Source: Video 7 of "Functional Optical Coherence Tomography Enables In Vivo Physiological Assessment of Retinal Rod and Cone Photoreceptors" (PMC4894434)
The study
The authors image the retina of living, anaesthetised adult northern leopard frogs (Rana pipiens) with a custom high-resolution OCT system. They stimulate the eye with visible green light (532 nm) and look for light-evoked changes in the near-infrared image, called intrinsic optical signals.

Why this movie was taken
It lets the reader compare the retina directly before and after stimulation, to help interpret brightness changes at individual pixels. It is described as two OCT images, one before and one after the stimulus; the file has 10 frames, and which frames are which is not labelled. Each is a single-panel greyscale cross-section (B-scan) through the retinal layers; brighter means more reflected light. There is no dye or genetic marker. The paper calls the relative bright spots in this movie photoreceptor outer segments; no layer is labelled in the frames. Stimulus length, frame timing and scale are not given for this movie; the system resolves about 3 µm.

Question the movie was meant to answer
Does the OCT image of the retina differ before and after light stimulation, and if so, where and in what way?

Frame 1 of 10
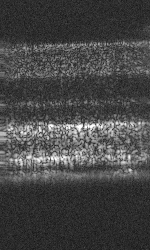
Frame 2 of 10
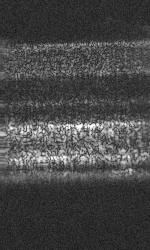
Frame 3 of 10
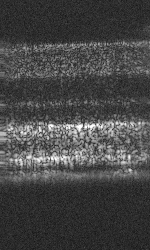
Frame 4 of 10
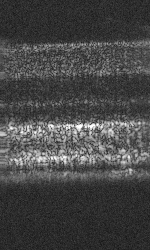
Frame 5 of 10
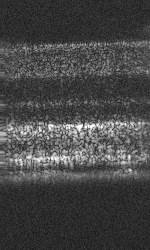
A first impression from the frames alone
Outer-segment reflectance pattern is redrawn between two better-preserved rows, with no visible change in band thickness. Seen: spots midway and deeper along the probable outer segments are rearranged between the two images. The inner-border reflectors, and most clusters of the row facing the pigment epithelium, stay recognisable. The earlier notes estimate two to three times more change here than in the inner retina at equal reflectance. Known: rhodopsin discs fill this region, and light can deform outer segments at nanometre scale. Inference: disc spacing or segment tilt may change while the ends stay nearly fixed. The non-monotonic depth profile is hard to get from rigid tissue motion alone. Alternatives are weaker multiply scattered speckle in the middle of the band, or out-of-plane motion that affects fine scatterers more than large ones.

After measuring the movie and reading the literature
Mid outer-segment texture changes more than its borders
In one before/after pair of frog retina images, the fine texture midway along the photoreceptor outer segments is largely redrawn while the rows at its two ends mostly survive; the source paper already describes and plots outer-segment changes of this kind, and a milder drift occurs without any abrupt trigger.

Three tests this claim needs could not be run: a no-flash pair at the same interval, phase-resolved data, and a marked flash time. What follows is one image pair plus four other recordings; light as the cause is inferred and the mechanism is untested.

Rod outer segments in the frog are stacks of discs between a bright inner row (the ellipsoid) and rows near the pigment epithelium. The reader said texture midway along them is redrawn while both rows survive. The pixels agree for this pair (two images shown five times). Correlation is 0.91 at the inner row, 0.39-0.41 midway and 0.82 at the deep row, against 0.70-0.77 in the inner plexiform layer; the choroid side also falls, to 0.53-0.58. Equal-brightness windows keep the contrast (0.34 against 0.77), and band thickness changes by -0.04 px, uncertain to about 0.3 px. Sideways or axial shifts of up to 4 px do not restore the middle, though the search recovers an imposed shift in 26 of 26 blocks. Spots moving intact, the authors' wording, is thus insufficient within that range; tilt or larger swing is not excluded.

The registration movies hold one longer recording. Near frame 100 the outer retina switches abruptly and lastingly: at matched inner-retina similarity, mid segment drops from 0.67 to 0.19, inner row from 0.93 to 0.81, plexiform layers hardly. I infer that this is the flash. Three of three map movies are quiet before the stimulus and active in the outer retina after it.

Several results go against the reader. Both borders are spared in only one of four other recordings: Video 9 loses its deep row (0.37-0.41), map s2 is densest at its deep edge, and s7 fades gradually. Figures 5d3 and 5d5 show prompt signals at both borders. Before the step, the mid segment already drifts from 0.71 to 0.54 as the interval grows, while the inner row holds at 0.91-0.92. That is part of what the reader said would refute the idea, and it could explain the main pair (about 25%). Light-evoked rearrangement of sub-resolution scatterers remains likeliest (about 70%).

The core is already in the source paper, which names the outer segment, describes this movie, and plots changed pixels as a dome over the segment with little at its borders. A review reports shrinkage and swing of frog rod outer segments. Left over are the correlation profile, the shift test and the drift, each from one or two recordings. Two closely related papers could not be opened, and Figures 1, 4, 7 and 8 were not viewed.

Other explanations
1. Spontaneous decorrelation plus residual motion as main cause in this pair, about 25%. For: before the step in Video 9, at IPL match 0.75-0.85, mid outer segment falls from 0.71 (20-45 frames) to 0.54 (46-90), rows 137-142 from 0.64 to 0.45, inner row stays 0.92/0.91. This partly meets the reader's refutation test. Against: across-step loss is larger at the short interval (0.26-0.28); pre-stimulus maps are quiet.
2. Out-of-plane or rigid motion alone, under 5%: IPL intact, profile non-monotonic, local shifts do not help, step without IPL change.
3. Bright spots moving sideways intact (authors' wording). Shifts up to 4 px restore neither the main mid-band (0.40 to 0.46) nor Video 9 across the step (0.32 to 0.42, chance 0.32; 23% of blocks beat the chance limit). Tilt, larger moves, out-of-plane swing or sub-resolution relative movement remain possible, so phototropism is not excluded.
4. Weak signal or multiple scattering as sole cause, under 5%: brightness-matched IPL is more stable; it may still amplify sensitivity.
5. Compression or repeated frames exist in s9/s10 but cannot make a layer-confined lasting step.

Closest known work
Nearest opened: PMC4894434 (the source). Same: OS-centred, mixed-polarity change, depth plot, this very pair. Differs: thresholded intensity, read as displaced spots.
PMC9013890 (opened, passages; review): light-evoked frog rod OS shrinkage, shortened inter-disc spacing, swing toward the stimulus, OCT locating it to the OS; no depth-wise speckle correlation in the passages read.
PMC12775420 (opened, passages): fast rod OS contraction by phase OCT in rodents and humans; cites birefringence loss in frog retina.
PMC4428573 (functional OCT of phototropic change, 2014) and PMC5946809 (2018): tried, not openable, so they may already contain what is left.
PMC11770343, PMC11186825: abstracts in search only.
Left as new: the correlation profile, the failed shift test, and the pre-step drift, each from one recording.

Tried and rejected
Rigid registration error: rejected. Block shifts up to 4 px: do not restore the mid-band, positive control passes. Brightness and saturation: rejected. Thickness: nothing above about 0.3 px in the main pair; Video 9 -0.16 px (-0.42 to 0.38), unresolved. Main pair being drawn from Videos 8/9: rejected, best r 0.09. Edit at the step: rejected, IPL continuous. 'Two preserved rows' as a general rule: rejected, 1 of 4 other recordings. Eight literature searches gave no paper on depth-wise speckle decorrelation of outer segments after a flash; not exhaustive.

